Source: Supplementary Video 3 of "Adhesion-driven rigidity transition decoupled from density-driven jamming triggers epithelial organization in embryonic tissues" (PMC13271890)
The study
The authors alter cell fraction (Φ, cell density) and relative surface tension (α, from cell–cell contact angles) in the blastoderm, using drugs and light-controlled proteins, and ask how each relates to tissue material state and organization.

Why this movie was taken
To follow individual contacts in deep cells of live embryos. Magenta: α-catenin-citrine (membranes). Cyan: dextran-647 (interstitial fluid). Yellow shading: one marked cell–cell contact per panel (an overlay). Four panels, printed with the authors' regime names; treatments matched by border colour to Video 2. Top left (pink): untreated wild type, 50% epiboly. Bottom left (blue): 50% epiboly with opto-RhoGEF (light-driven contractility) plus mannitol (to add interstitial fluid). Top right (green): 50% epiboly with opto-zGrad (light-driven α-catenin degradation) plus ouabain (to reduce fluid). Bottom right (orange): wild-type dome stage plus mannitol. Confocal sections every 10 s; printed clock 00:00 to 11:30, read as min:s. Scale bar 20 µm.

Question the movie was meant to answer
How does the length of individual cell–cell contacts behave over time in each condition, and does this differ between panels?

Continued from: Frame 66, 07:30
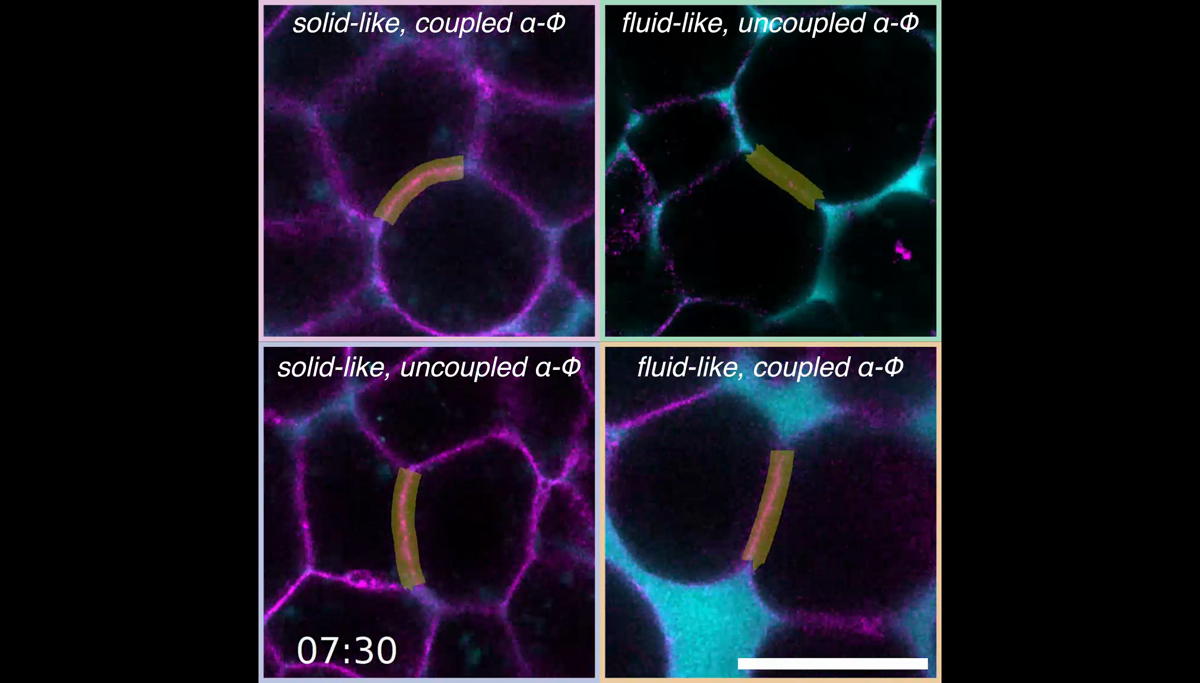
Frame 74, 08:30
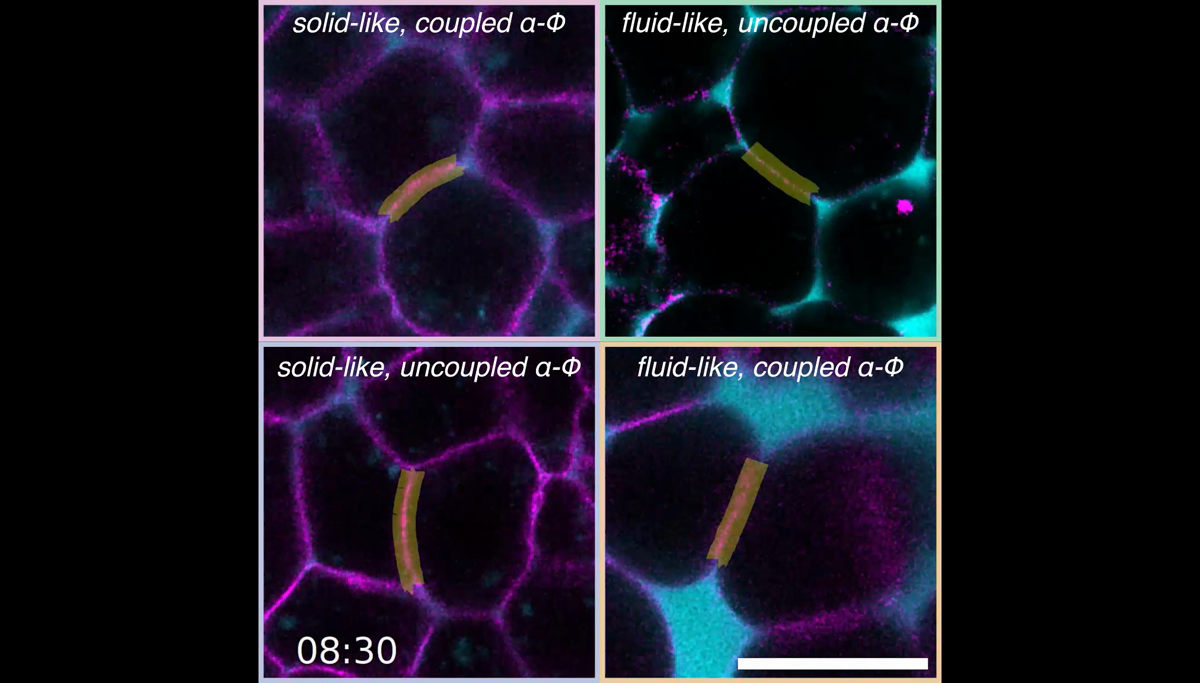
The α-catenin-depleted pair keeps its newly expanded contact, at about 8–9 µm, so the last spreading was not a momentary excursion. Dextran beside it thins to a narrow seam as the incoming cell, now the third cell, presses along the lower partner, consistent with crowding holding weakly adhesive membranes together. Elsewhere packing still changes: a rounded profile comes into view beneath that partner by 08:20, flanked by fluid. The bright α-catenin cluster compacts and stays well inside the third cell, favouring an internal aggregate.

The dome-stage mannitol pair fluctuates between about 11 and 13 µm, ending near 11.5 µm. Its larger partner probably loses contact with the neighbour above, as a dextran channel replaces a fuzzy α-catenin interface. Diffuse α-catenin also grows across that partner's interior, probably membrane seen face-on, so tilting or movement in depth may contribute.

Opto-RhoGEF cells reach about 14–14.5 µm at 07:40 and 08:10 and return to about 13 µm each time. At one end, the short interface that one partner shares with the cell below has dropped to about 3 µm, from about 6 µm at the start, so the marked contact may be gaining at its neighbour's expense. Wild-type cells shorten slightly, from about 11 to 9.5–10 µm, as their interface flattens.

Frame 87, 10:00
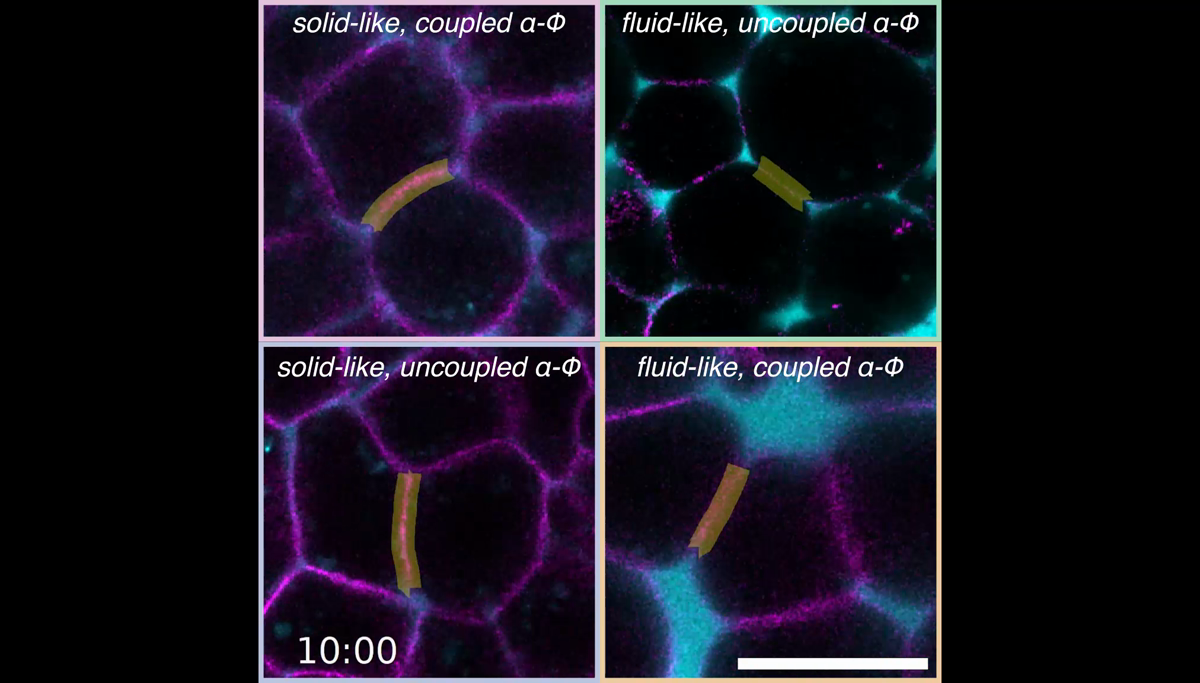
The α-catenin-depleted pair now gives up its expanded contact. It holds about 8–9 µm until 09:30, then drops to about 6.5 µm by 10:00. The third cell still lies close to the lower partner, and its boundary with the upper partner tightens from a dextran-filled wedge to a thin, punctate α-catenin line. Crowding therefore does not secure the marked contact, as I suggested; apposition is probably being redistributed among neighbours. Whether this leads to neighbour exchange is unclear. The compact α-catenin cluster breaks into smaller spots from 09:30, or drifts out of focus.

The dome-stage mannitol pair slips from about 11.5 to 10 µm. On its larger partner's opposite side, diffuse α-catenin sharpens into a distinct interface with a neighbour occupying the former dextran-lined edge. This supports a face-on membrane tilting or moving into edge-on view, so it need not be a newly formed contact.

Wild-type cells fluctuate between about 9.5 and 11.5 µm. Opto-RhoGEF cells hold about 12.5–13 µm as their interface straightens, but dextran seeps along the short interface at its lower end from about 09:10, loosening one partner from the cell below.

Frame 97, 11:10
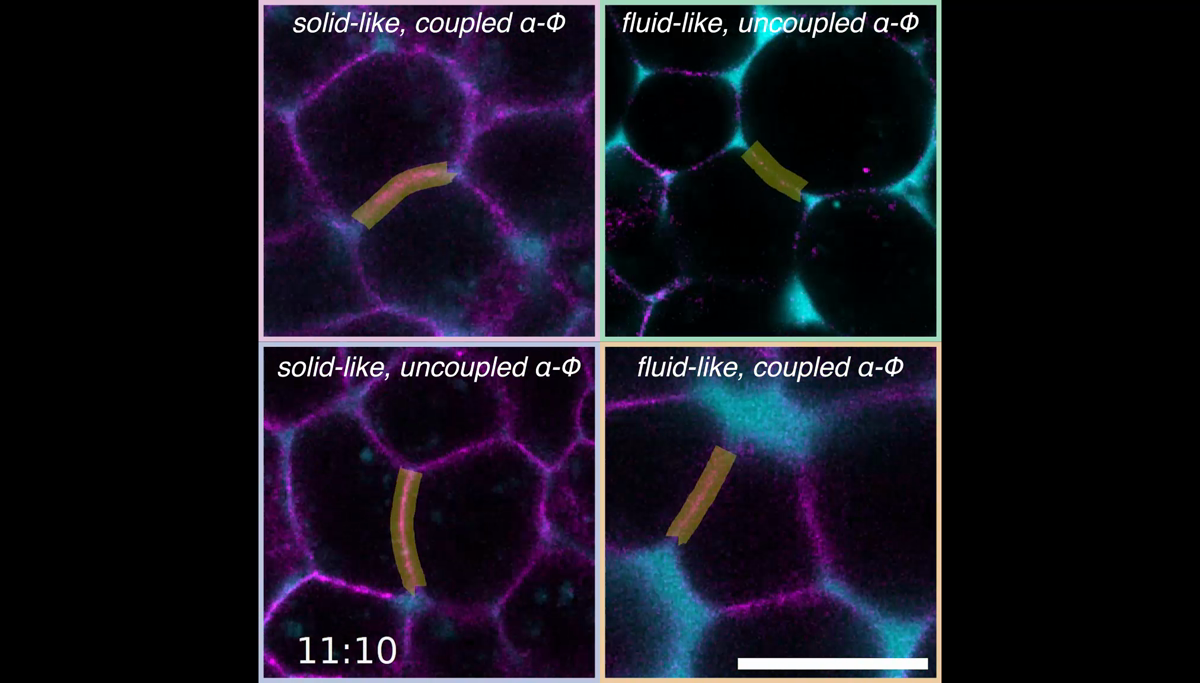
The dome-stage mannitol pair reverses another loss: its contact slips from about 10 to 8.5 µm by 10:40, then re-spreads to about 11 µm as its end advances into the narrowing fluid pocket. The larger partner's lower interface instead shortens by roughly 2 µm while dextran widens at its far corner, so one cell gains and loses contact at once, though its shrinking profile may partly reflect movement in depth.

The α-catenin-depleted pair fluctuates between about 6.5 and 8 µm, ending near 7.5 µm, so its previous drop did not lead to separation. Dextran thickens around the third cell, and the rounded cell below fades, probably leaving the plane.

Opto-RhoGEF cells hold their marked contact at about 12.5–14 µm, but the short interface at its end is lost: by 10:20 a triangular dextran pocket sits where one partner met the cell below, so four cells now face one fluid-filled corner. This could be the middle of a neighbour exchange or simply a corner opening. Wild-type cells keep about 10–11.5 µm although their lower partner becomes more angular. Across the movie, solid-like contacts have varied by about 3–3.5 µm without lasting drift, against roughly 2.5–9 µm (α-catenin-depleted) and 8.5–16 µm (dome) lengths in fluid-like tissues. With one contact per condition, this illustrates greater lability rather than measuring exchange.

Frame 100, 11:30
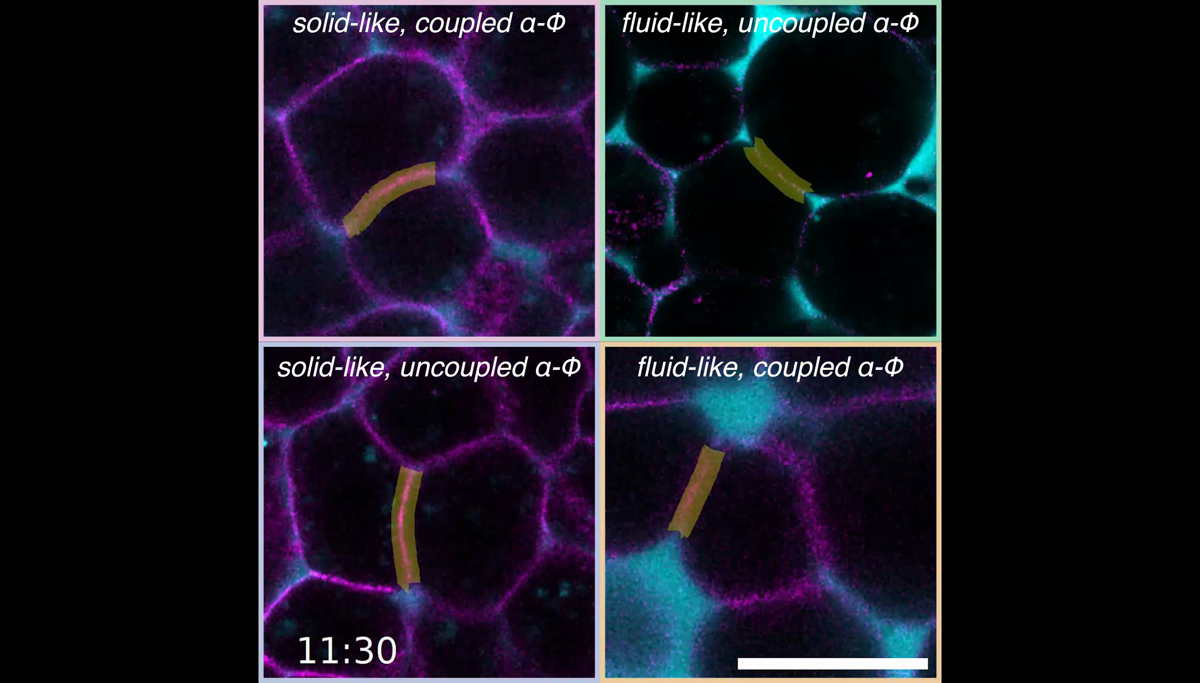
The fluid-like contacts keep fluctuating to the end, in opposite directions. The dome-stage mannitol pair loses part of its recent gain, shortening from about 11 to 9.5–10 µm by 11:30, even as the pocket at its end contracts into a rounded shape. The larger partner's opposite neighbour and the cell above close in along that pocket's far side, where α-catenin replaces dextran. Fluid is therefore probably redistributed among several interfaces, though blurred membranes suggest oblique sectioning too.

The α-catenin-depleted pair spreads slightly, from about 7.5 to 8 µm, while the broad fluid corner between lower partner and third cell thins to a seam, reversing the earlier thickening. A bleb or cell tip appears in a nearby pocket.

Wild-type (about 11–12 µm) and opto-RhoGEF (about 12.5–13 µm) contacts hold, while the dextran pocket at the opto-RhoGEF contact's lower end enlarges to about 3 µm² and still separates the cells around it. Overall, labile marked contacts accompany α-catenin depletion despite ouabain, and steadier ones accompany contractility activation despite mannitol. That would fit contact tension, rather than packing alone, governing stability, but four contacts cannot establish it, and the opening corner shows that not every interface in the opto-RhoGEF tissue is stable.

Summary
Deep cells of the blastoderm hold or lose contacts according to a balance. Cadherin–catenin adhesion and low interfacial tension spread a contact, and cortical tension on fluid-facing surfaces rounds cells apart; this is known from other work (PMC8055543, PMC3722483). Wild-type cells at 50% epiboly kept their marked contact at about 9–12 µm while it bowed and flattened. Opto-RhoGEF plus mannitol cells kept about 11–14.5 µm while it tilted and curved, but the short interface adjoining its lower end shrank from about 6 µm to almost nothing by 10:20 and became a fluid pocket shared by four cells. The α-catenin-depleted pair (opto-zGrad plus ouabain) nearly separated at about 2.5–3 µm (00:30, 03:30–03:40), spread to about 9 µm by 07:30, fell to 6.5 µm by 10:00 and ended near 8 µm. Neighbours shifted around it, partly in depth, and one was probably replaced by another cell. Dome-stage mannitol cells extended their contact from about 10 to 16 µm by 04:30, shrank it to about 8.5 µm by 10:40 and ended near 9.5–10 µm, while an opposite interface of one partner shortened from about 9.5 µm at 03:00 to nothing at 06:00. No marked pair visibly separated completely.

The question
Marked contacts in both solid-like panels stay near one length; those in both fluid-like panels drift far from it, in both directions. The standard deviation is about 7% of the mean length for wild type and for opto-RhoGEF, against 16% for dome and 32% for the depleted pair; full ranges are about 3–3.5, 3.5, 8 and 6.5 µm. Changes between successive sections are similar in all panels (about 0.7–0.8 µm, partly tracing error), so the difference lies in slow excursions over minutes, not in faster jitter. Frames at 00:00, 03:40, 07:30 and 10:00 show this for the depleted pair, and 00:00, 04:30 and 10:40 for the dome pair, whose similar start and end lengths hide the excursion. The movie answers the question clearly for these four contacts, but only partly for the conditions: each has one contact, in one optical plane, so movement in depth can mimic length changes. It does not show a completed neighbour exchange or establish that tension rather than packing is the cause.

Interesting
1. One dome-stage cell trades contact between its sides: from 03:40 to 04:30 its marked contact gains about 3 µm while the opposite interface shortens, and that interface gives way to fluid by 06:00. Opposite changes recur around 11:10. Contacts may share limited surface or be linked through displaced fluid, but the two also shrink together after 04:30. Moderately sure, because depth confounds it. Test: fast volumetric imaging, correlating contact areas with pocket volumes.

2. In the solid-like opto-RhoGEF tissue the marked contact persists while the interface next to it collapses into a four-cell fluid corner (compare 00:00, 07:40, 11:30). It may be an early neighbour exchange or a small fluid gap opening under contractility with mannitol. I am sure of the shortening, unsure of its meaning. Test: longer volumetric movies, scoring whether a new contact forms across the corner.

3. Wild-type and opto-RhoGEF interfaces bend and straighten (wild type: flatter at 03:20, bowed at 11:30), so pressure differences between neighbours may fluctuate. I am fairly sure of the bending, unsure of the cause. Test: 3D curvature analysis with local ablation or pressure measurement.

4. A bright α-catenin cluster comes in with the cell that fills the corner of the depleted tissue, lies well inside it at 08:30, and later fragments or leaves focus. It may be internalized junctional material or a degradation aggregate; the interior location is likely, its identity a guess. Test: co-label cadherin, endosomes and lysosomes, with unilluminated controls.

